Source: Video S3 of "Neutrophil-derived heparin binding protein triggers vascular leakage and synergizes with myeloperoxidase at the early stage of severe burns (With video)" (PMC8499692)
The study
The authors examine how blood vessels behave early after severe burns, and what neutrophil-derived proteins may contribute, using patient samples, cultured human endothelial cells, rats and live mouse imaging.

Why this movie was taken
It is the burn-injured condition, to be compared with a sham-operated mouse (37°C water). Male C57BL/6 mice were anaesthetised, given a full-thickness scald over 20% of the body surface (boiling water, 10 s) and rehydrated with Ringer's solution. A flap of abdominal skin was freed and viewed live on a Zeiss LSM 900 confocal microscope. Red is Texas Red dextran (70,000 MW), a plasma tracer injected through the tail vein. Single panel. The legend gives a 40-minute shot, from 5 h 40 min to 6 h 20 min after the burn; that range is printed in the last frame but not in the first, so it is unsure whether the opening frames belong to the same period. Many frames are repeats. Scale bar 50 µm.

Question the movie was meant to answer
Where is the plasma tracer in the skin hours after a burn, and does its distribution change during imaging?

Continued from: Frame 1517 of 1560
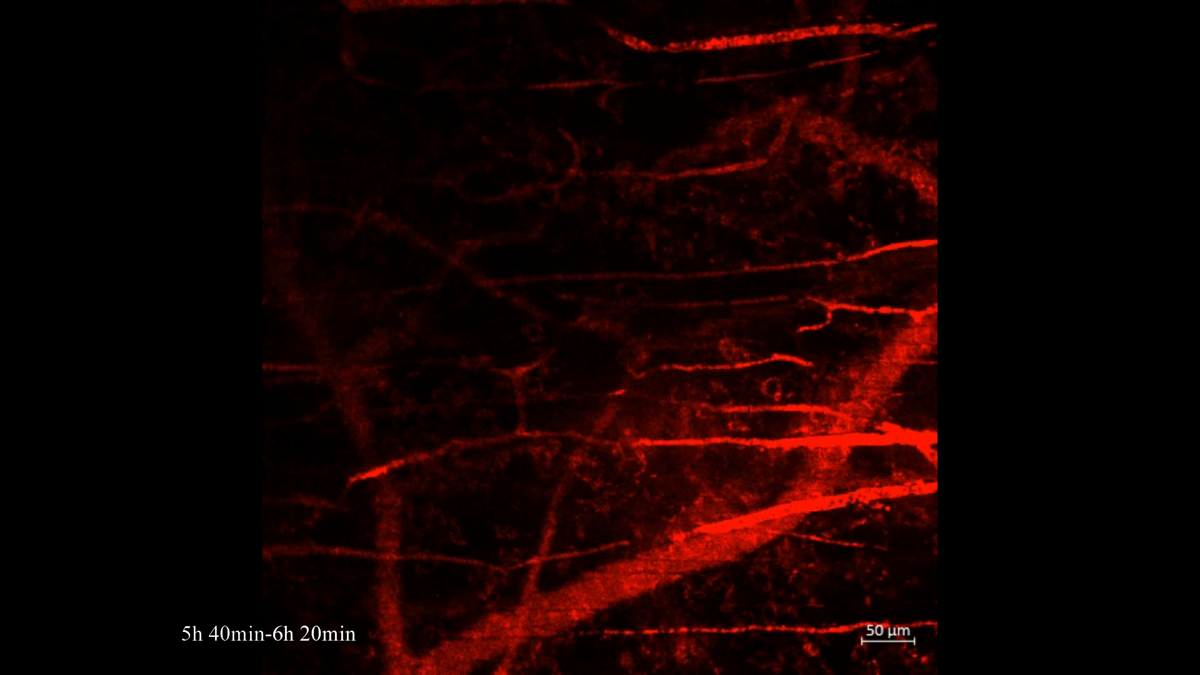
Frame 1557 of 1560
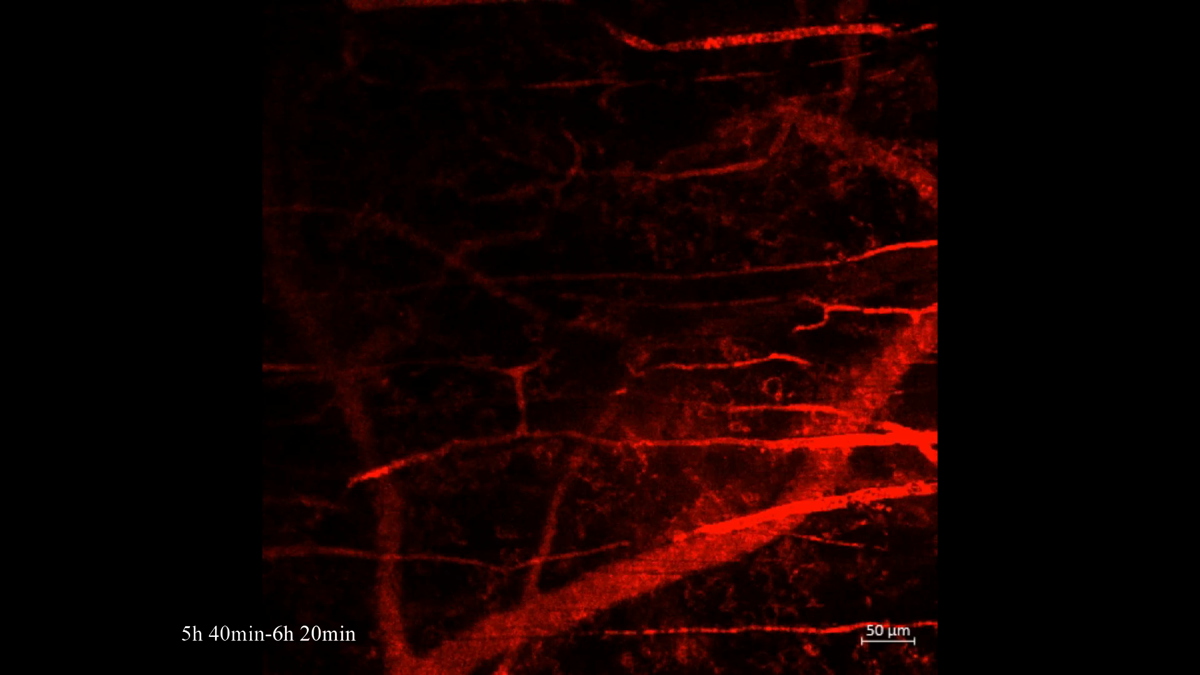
The haze between the crossing capillaries and beside the trunk still rises, by about 5% over this short interval and at much the same pace as before, while the trunk dims slightly. There is no sharp front, so dextran is probably still seeping out diffusely here at the end of the recording. This movie alone does not show that the burn caused it; the sham mouse is needed for that comparison.

The main crossing capillary keeps carrying plasma, but its filling changes along its length. Its middle stretch thins and dims early, leaving the strongest signal near and beyond the trunk. A short gap opens where it approaches the trunk and soon refills, which suits a passing blood cell or a brief plug. Meanwhile the fork's upright stem brightens early and then partly fades, though its oblique arm stays faint. Nearby, the hooked capillary, the trunk's companion and the ring-like profile barely change, so local redistribution of plasma and red cells is plausible, although slight tilt could contribute. The fork's earlier fading was therefore not a lasting loss of plasma access to its stem.

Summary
Endothelial junctions and glycocalyx normally hold back most albumin-sized molecules, so 70-kDa dextran reports both plasma filling and barrier failure. The movie covers 5 h 40 min–6 h 20 min after the burn, and the opening frame belongs to the same recording. If the 40 minutes are spread evenly, a new scan comes about every 6 s.

At frame 1, dextran filled a probable venular trunk 25–30 µm wide, its branches and a loose capillary mesh, with only patchy haze beside the trunk. Long parallel capillaries, probably supplying the panniculus carnosus, then came into focus. From about frame 309, and clearly after 569, the tissue around the crossing capillaries and the trunk's bend filled with a diffuse haze that kept growing to frame 1557. Around frames 557–569 and 941–965 the flap jolted and sprang back, without lasting swelling. Between about frames 1078 and 1113 the optical plane moved toward the trunk's layer; the haze thinned, then rose again. Some capillaries nearly stopped flowing while others kept moving.

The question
Hours after the burn, the brightest tracer is still inside vessels, but dextran also lies between them, and that part increases during imaging. Between the crossing capillaries, tissue signal rises about twelvefold from frame 113 to 1557, while the trunk ends little brighter than at 113. The rise is smooth, resumes after the change of depth, and continues between frames 1317 and 1557 as the trunk and distant tissue dim. Focal drift and glare from bright capillaries add to it, so its exact size is uncertain, but they do not explain the whole pattern. Progressive, regional leakage is the best reading. It spreads as a diffuse cloud; no sharp front or single rupture is seen.

In the sham movie, tissue between vessels stays essentially dark through the dextran-only part, even beside venules. This supports a burn effect, but each movie shows one field, in different vessel layers and perhaps with different settings. Nothing here tests neutrophil proteins.

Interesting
1. Leakage is regional. Haze is strongest around the trunk's bend and its narrow companion, where capillaries converge, while tissue far away stays almost dark. Leakage may be greatest on the venular side; patchy venular leakage is known in inflamed cremaster muscle (PMC5976979). Confidence is moderate for the location and low for the vessel type. Flow direction, junction staining and z-stacks of burned and sham mice would test this.

2. Flow is redistributed among capillaries. The main crossing capillary pauses twice (about frames 187–292 and 445–484) and restarts; the long capillary and its neighbour become almost stagnant after about frame 680, with gaps creeping at about 1–2 µm/s at times, against about 240 µm/s for red cells in resting rat muscle (PMC8087980). Plasma loss, packed red cells, leukocyte plugs or the flap surgery could cause this. Confidence is high that flow is very slow, but low for a link to the burn, since a sham muscle capillary also looks nearly still. Labelled red cells and neutrophils with fast line scans would test this.

3. Fixed rings, some about 15 µm across, sharpen between the crossing capillaries and travel with the tissue. They may be macrophages holding dextran, but skin perivascular macrophages can capture it straight from blood (PMC4961461), so the rings do not prove leakage. Confidence is low to moderate. Macrophage labelling and z-stacks would test this.

